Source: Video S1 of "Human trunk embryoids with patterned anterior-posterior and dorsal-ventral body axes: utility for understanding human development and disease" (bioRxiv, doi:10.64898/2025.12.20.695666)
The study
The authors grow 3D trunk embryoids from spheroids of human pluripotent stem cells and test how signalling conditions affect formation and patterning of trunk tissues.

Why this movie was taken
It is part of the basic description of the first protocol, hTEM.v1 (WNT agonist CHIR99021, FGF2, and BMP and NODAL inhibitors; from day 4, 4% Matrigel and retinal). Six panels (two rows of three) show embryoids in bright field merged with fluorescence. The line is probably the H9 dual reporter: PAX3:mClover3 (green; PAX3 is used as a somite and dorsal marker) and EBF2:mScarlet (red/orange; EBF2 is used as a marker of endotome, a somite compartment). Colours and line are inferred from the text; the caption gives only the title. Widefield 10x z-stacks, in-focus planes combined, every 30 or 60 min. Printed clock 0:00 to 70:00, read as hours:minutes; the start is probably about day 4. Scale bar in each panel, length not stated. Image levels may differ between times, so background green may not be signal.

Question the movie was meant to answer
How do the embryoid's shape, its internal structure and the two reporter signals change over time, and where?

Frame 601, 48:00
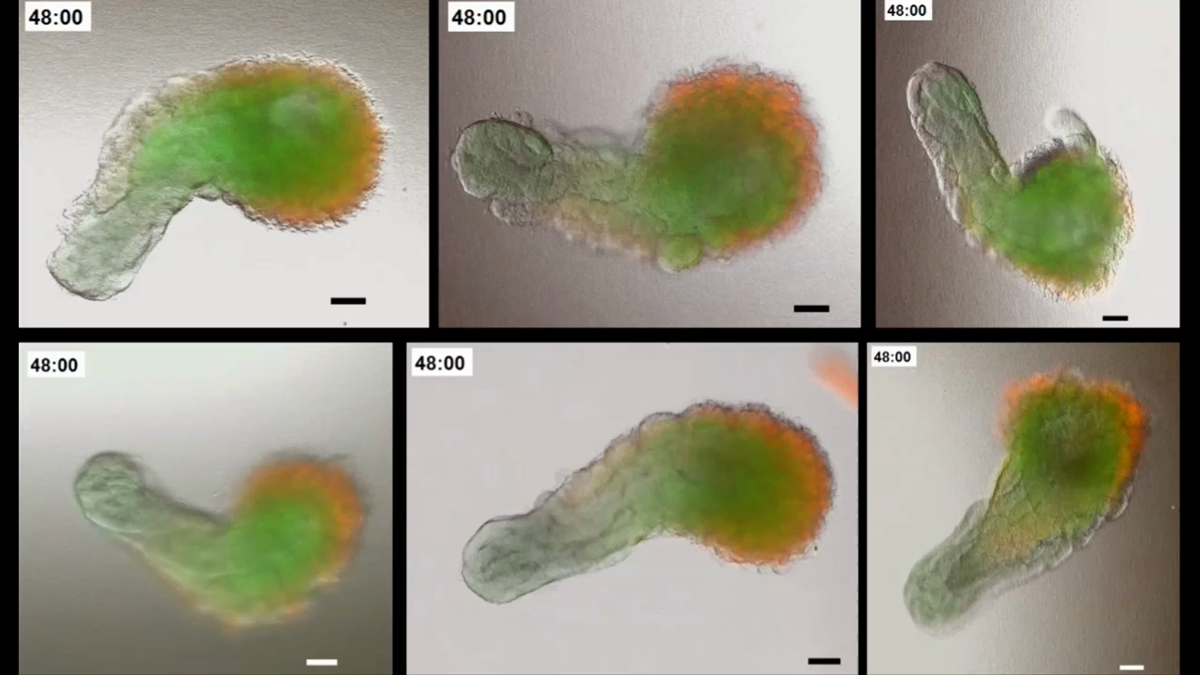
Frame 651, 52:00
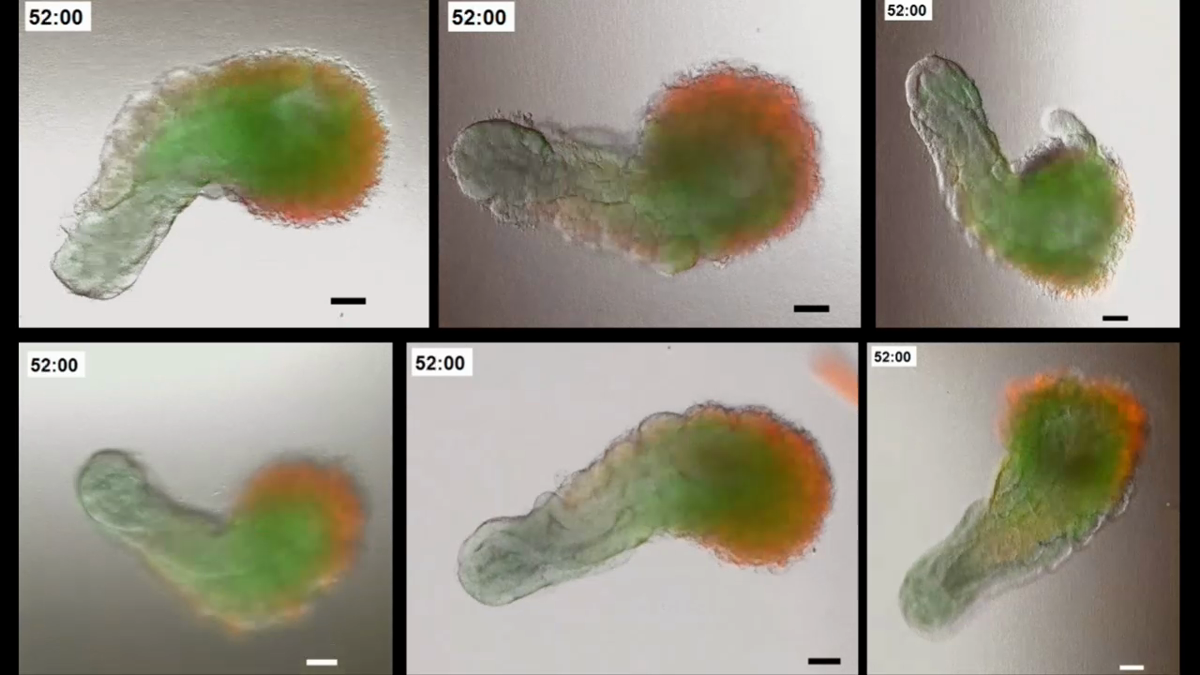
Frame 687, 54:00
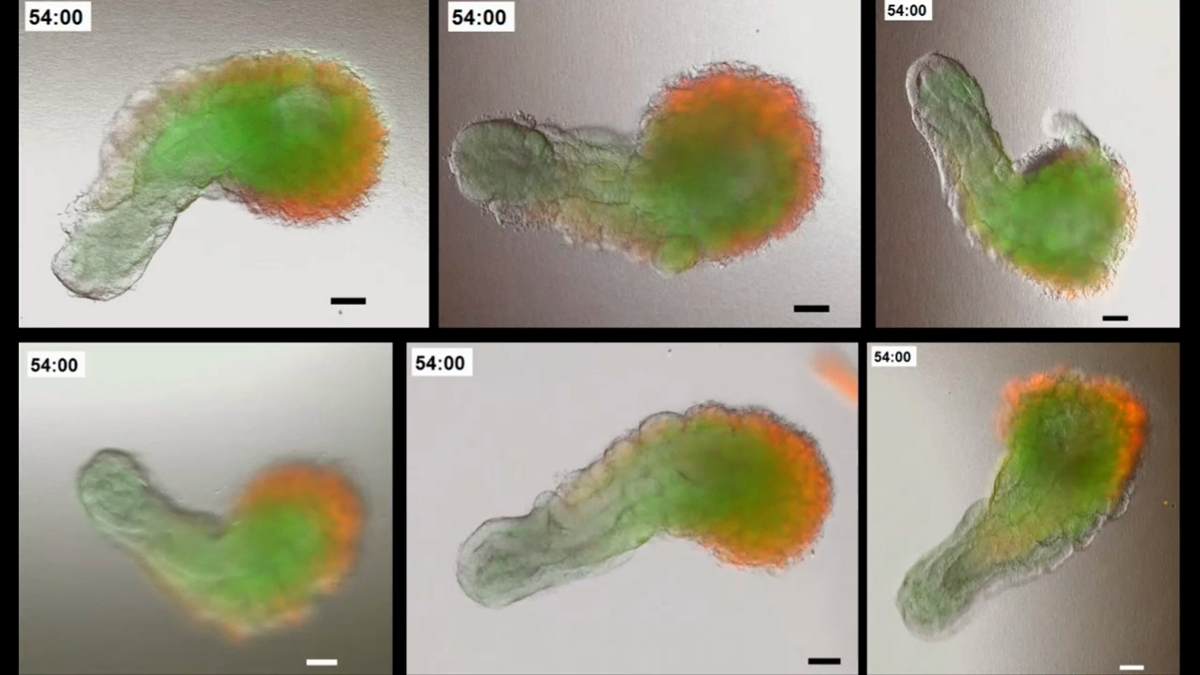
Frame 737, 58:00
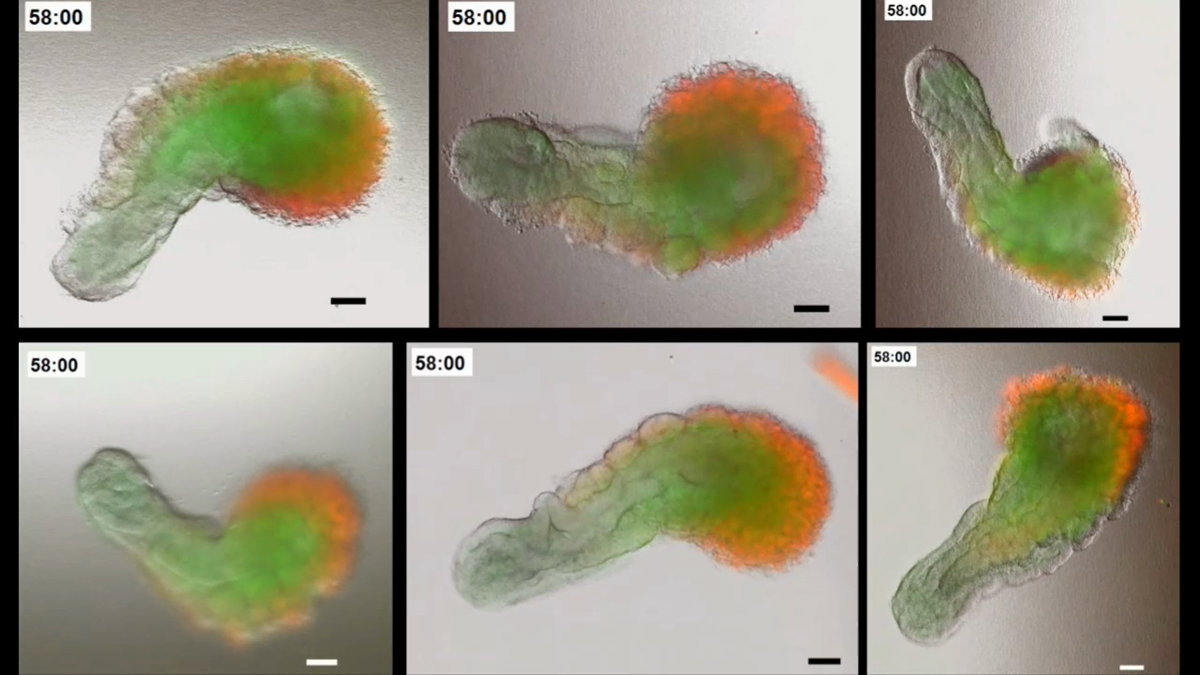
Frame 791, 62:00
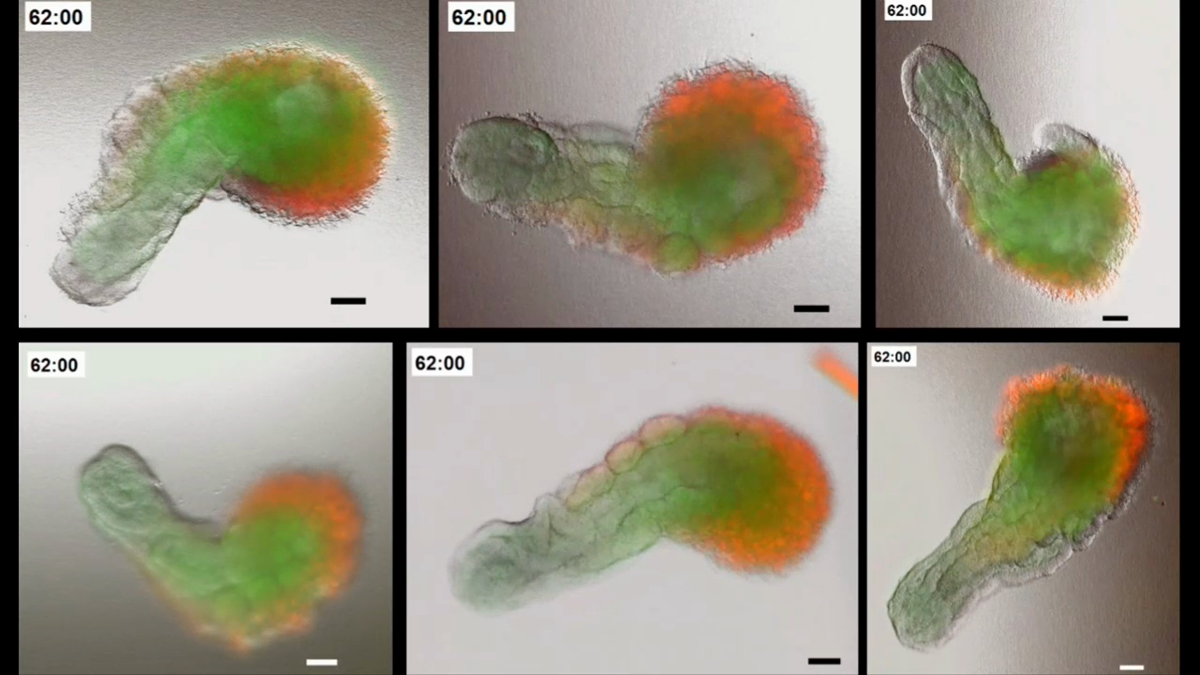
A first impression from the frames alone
The best somite candidates are pale inside and low in the PAX3 somite reporter. The lower middle lobes with nearly closed outlines look pale inside and carry an EBF2 tinge at their edge, while strong PAX3 reporter sits in the tissue beside them. The upper left flank lobes are also paler than the PAX3-positive interior. If PAX3 marks somites here, the clearest blocks should express it. Possible readings are thin-walled vesicles, blocks that have already lowered PAX3, tissue too thin to give much signal, or real somites with the interior PAX3 domain being dorsal neural tissue. The last reading would reverse the simple view of PAX3 as mainly a somite signal in this movie.

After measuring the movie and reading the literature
Pale somite-like lobes still carry PAX3 reporter
Four of four clearly outlined blocks measured in two human trunk embryoids carry the green PAX3 signal, so their pale look does not show that somites lack PAX3, although they are less green than the deep core and a third embryoid's side blocks really are pale.

What cannot be tested comes first: this movie gives no per-cell PAX3, tissue thickness or marker identity, and Video S2 has other markers. Whether the lobes are somites, and why they look pale, is therefore inferred.

Somites are PAX3-positive epithelial blocks, and dorsal neural tube also makes PAX3; a close opened precedent, human RA-gastruloids, shows both. The first reader saw pale lobes beside a green core and asked whether the green might be neural.

The lobes are real. Three close along the lower middle stalk between about frames 651 and 751, each with EBF2 on its outer edge. One round lobe stands under the upper middle embryoid. All four contain green. At frame 701, after separating orange from green, they reach 0.96-1.17 of adjacent core. A lobe some 40 px wide offers less light path than a stalk of about 105 px, so thinness could explain their look.

Several results go against that. With a reference 45-65 px deeper, lobes 2 and 3 have only 0.6-0.8 of the core's green, and 0.44-0.6 if more orange bleeds into green. Core light may spill into lobes. In the upper left, two of two flank patches are pale already at frame 577, and one is not clearly thin. The observation thus holds against deep core and in the upper left, but "low in PAX3" does not hold for the best-outlined lobes beside their immediate neighbours.

Channel faults add to the impression. Green lies 3-5 px low in the lobe-free tip through frame 801, which accounts for part of the green-poor rim; at 899 the tip offset is only 0.5 px. Late frames lose focus, and red moves outward. A late fall in lobe green holds in two of four lobes and is reference-dependent in the other two.

The source paper is more informative on identity. Sections show PAX3 in rounded somites and in neural tube (Fig. 1F, 1L). Its dot plot has PAX3 high in early and middle somite, reduced in EBF2-high late somite and low in neural tube (Fig. 1K). EBF2 lies at the lateral or peripheral somite. Orange, less green outer walls are therefore expected, and the proposed reversal, with PAX3 mainly neural here, is unlikely (about 10%).

I favour thin PAX3-positive somites with an EBF2 rim and some misregistration (about 60%), with real PAX3 lowering in maturing walls as the chief rival or contributor. What remains new, the live timing of PAX3 loss in single somites, is weakly supported (12%).

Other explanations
1) Real PAX3 lowering as EBF2 rises: about 20% as main cause, more as a contributor. For: L-somite is EBF2-high with reduced PAX3 (Fig. 1K), endotome likewise in v2 (Fig. 2H); lobe 1 (0.96 to 0.53) and the upper middle lobe (1.17 to 0.82) fall late. Against: focus and channel changes coincide; lobes 2 and 3 do not fall with every reference; whole-embryoid PAX3 mRNA rises from day 5 to 7 in v1 (Fig. 2D), which does not exclude loss in lateral cells.
2) Interior green mainly dorsal neural tube, somites PAX3-poor: about 10%. For: PAX3 protein is present in hTEM.v1 neural tube; upper left has a strongly green tube-like core beside pale flank lobes. Against: Fig. 1K, sections, 4 green lobes, and bulk packed with epithelial somites (Fig. S1O).
3) Thin-walled vesicles, not somites: about 5%; no marker test possible.
4) Registration, focus and spill alone: about 5% as full account; insufficient for upper left at 577.

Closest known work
Nearest opened: PMC11469962, human RA-gastruloids with PAX3-positive somites and PAX3-positive neural tube, dorsal bias. Same double expression; fixed samples and no EBF2 reporter in the passages read. Left as new: only the untested live, single-lobe timing of PAX3 against EBF2. Also opened at PAX3 passages: PMC12717004, dorsal PAX3 somites in notochord-free human trunk-like structures; PMC9050736, PAX3 in late somites of human somitoids, exclusive with sclerotome markers, no neural tube; PMC10495111, zebrafish endothelial cells arising in pax3a-positive dermomyotome. Abstract only: PMC5487930, snake somite vesicles with Pax3 in the wall, later restricted; PMC8906808, human somitoids.

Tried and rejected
Raw G-B alone, replaced by unmixing where orange is strong. Blue darkness as a thickness correction: the overlay itself darkens blue. A mis-placed background patch in the upper middle panel, replaced by clean strips. A single adjacent core patch as sole reference: too favourable, so five depths were tested. Correcting frame 899 by the earlier tip offset: not justified, as the tip offset there is 0.5 px. Frame-to-frame level changes: only within-frame ratios used.

